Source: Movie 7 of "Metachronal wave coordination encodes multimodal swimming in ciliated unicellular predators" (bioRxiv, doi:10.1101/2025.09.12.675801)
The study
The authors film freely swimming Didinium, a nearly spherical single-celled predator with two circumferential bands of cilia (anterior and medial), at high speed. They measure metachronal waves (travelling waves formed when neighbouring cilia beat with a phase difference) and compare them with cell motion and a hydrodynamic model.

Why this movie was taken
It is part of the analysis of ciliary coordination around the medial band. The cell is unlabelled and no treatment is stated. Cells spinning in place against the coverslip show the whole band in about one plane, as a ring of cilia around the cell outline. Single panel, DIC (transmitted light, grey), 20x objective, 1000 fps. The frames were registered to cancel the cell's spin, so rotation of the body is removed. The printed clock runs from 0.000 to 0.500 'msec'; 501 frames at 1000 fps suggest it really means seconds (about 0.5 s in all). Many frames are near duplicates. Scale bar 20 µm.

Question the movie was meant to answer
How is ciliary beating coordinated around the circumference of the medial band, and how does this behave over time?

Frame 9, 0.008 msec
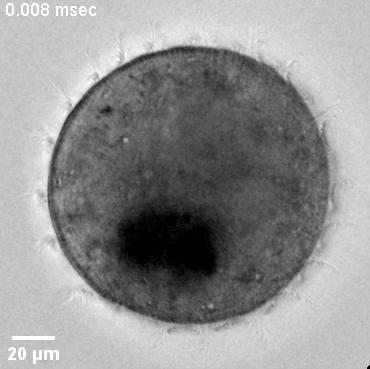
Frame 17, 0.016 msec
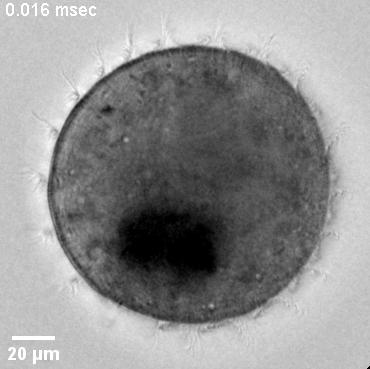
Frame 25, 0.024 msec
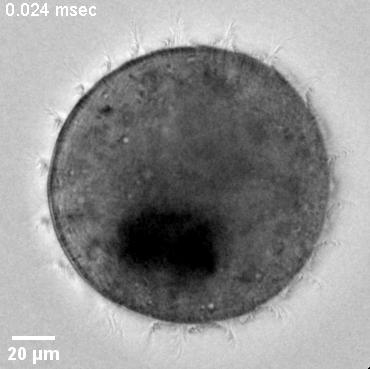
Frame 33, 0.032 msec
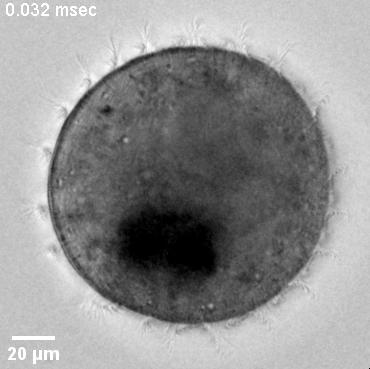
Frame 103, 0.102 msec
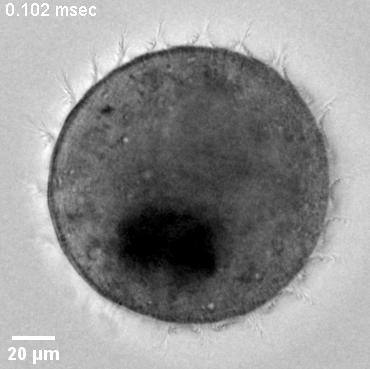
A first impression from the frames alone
Ciliary lean flips progressively before the beat slows: a possible early precursor of the stall. Seen in the kymograph: the thin streak left by extended cilia changes slope beat by beat. In the first beats (near frames 17, 48, 80) the tip crosses the sampled line several frames before the base. Near frame 113 tip and base cross almost together. Near frames 152, 194 and 241 the tip crosses after the base. The wave keeps the same direction, so a change in wave speed alone could alter the slope but not its sign. The drift is already under way while the period is still about 31-33 frames, and granule traces on the same line stay nearly flat. Inference: the stroke is being reoriented or reshaped before its frequency falls. In Paramecium and other ciliates, membrane potential and calcium control beat direction as well as frequency, so a graded reorientation without full reversal is plausible here. The notes treated crest shape mainly as a focus or contrast effect and missed this ordering in time.

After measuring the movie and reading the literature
Cilia shift their lean before a wave break
In the one wave break available (one spinning Didinium), the lean of the middle-band cilia shifted gradually against the direction of wave travel over about 0.2 s beforehand, including in one sector that still beat at its normal pace; whether this precedes other breaks, and what causes it, is untested.

Didinium swims with belts of cilia whose strokes run mainly toward the rear, with a sideways part that spins the cell. Here the wave round the middle belt breaks down over part of the circumference near frames 250-300 and then returns. This is one break in one cell. The tests that would settle the claim (other breaks, a second focal plane, voltage, calcium or flow) cannot be run on the supplied movies.

The first reader saw lean flip sign before the beat slowed. The flip is an artefact of a sampling line about 50 degrees off the local normal; along the true normal the tip trails the base in the beats before the break. The drift itself is there: backward lean rises from about 18 to 44 degrees over seven beats. It does not come first at that site; lean and beat interval change together.

The shift is wider than the reader saw. Median lean moves backward by 4, 8, 16 and 23 degrees in successive windows, in 29-30 of 36 bins. In the sector at 200-255 degrees forward lean falls from 32 to 23 degrees while the period is still 29-32 frames, at three of four sampled angles. There, lean changes before frequency.

Several measurements go against a whole-band reading. Six or seven of 36 bins moved the other way. A second method agrees in its central settings and nearer bands, but its farthest radial bands show no band-wide shift before the break and none at 200-255 degrees. On recovery the median returns to the start, but single bins remain scattered by a median of 16 degrees, so a reset is not shown site by site.

Tilt is unlikely before frame 250: the change is nearly uniform and six landmarks moved at most one pixel. Focus drift is unlikely as the main cause, since interior contrast is steady while ciliary texture rises 2.2-fold, but the rim sharpens slightly. Movies 4 and 6, without a break, lack the median shift and the rise; Movie 4 is the weaker control.

Best reading, inferred: stroke direction or shape changes gradually over much of the band, and one part then slows and loses its wave. This resembles early reorientation in Paramecium, where depolarisation changes stroke alignment and slows swimming, although one review says beating is faster above rest. Stroke direction cannot be told from waveform in one plane.

The preprint reports the break, its size and duration, and spin slowing; I found no mention of the lean drift. The deciding test is lean in the other events of Fig. S4.

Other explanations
1. Oblique sampling line makes the 'sign flip': seen, 0.95 for the sign, not for the drift.
2. Cell tilt: predicts opposite changes on opposite sides; these terms were under 2 deg to frame 250 and the six landmarks printed in full moved 0-1 px by frame 241. About 0.08 before frame 250. In frames 256-300 the cosine and sine terms reach 13.9 and -10.0, and interior correlation is 0.86 then 0.59, so the break and recovery are less secure.
3. Focus drift: would fit the rise in ciliary contrast. Interior contrast stays 5.4-5.7 to frame 300 and interior correlation 0.93-0.98 to frame 250, but rim gradient rises 29 to 31 and then 34. About 0.12.
4. Lean only follows slowing or changed phase: fits the reader's sector; across 17 neighbouring, non-independent sites rho is -0.48, p 0.053. It does not explain 200-255 deg. About 0.3 as sole cause.
5. Changed waveform or longer dwell at one end of the beat rather than direction: not excluded, about 0.4 within the 'real' explanation.
6. Shift confined to some sectors (300-359, 200-255, parts of 0-80) rather than the whole band: not excluded, 0.45; supported by the opposite-moving bins and the farthest band pair.
7. Ordinary drift in any recording: not seen in 2 of 2 controls.

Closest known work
Nearest opened: PMC4588038 (passages): in Paramecium, hyperpolarisation and depolarisation change the power stroke and how far it aligns with the posterior, and depolarised cells slow. Left as new: time-resolved ciliary lean before a spontaneous local wave break in Didinium, in 1 event. PMC8964087 (opened, passages): small depolarising stimuli lower swimming speed and beat frequency, stronger ones reverse the stroke. PMC8208649 (opened, passages): small depolarisations reorient only some cilia, and coordination is disrupted on reorientation; it also says beating is faster above resting potential, so the frequency sign is not settled and counts against the slowing link. PMC9946239 (opened, passages): cilia go from rear-right to front-right on reversal, regions out of step; flow measured, not single cilia. Source preprint 10.1101/2025.09.12.675801 (opened): same event without lean. Didinium electrophysiology exists to my recollection (1990s) but was not found: a lead only.

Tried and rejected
Structure-tensor lean: driven to +/-90 deg by near-surface structure. Filtered-phase frequency: locked on the second harmonic; replaced by autocorrelation and crest picking. Unwindowed phase correlation of interior patches: looked pinned at zero; replaced by template matching. Background shading as a measure of spin: not usable. Went against my reading: no lead at the reader's site; farthest band pair without the band-wide shift before the break; 6-7 of 36 bins moving the other way; reset not shown bin by bin; lean on the left side after about frame 385 falls to -40 deg with no break there, which I attribute to changed tilt/focus but did not prove.

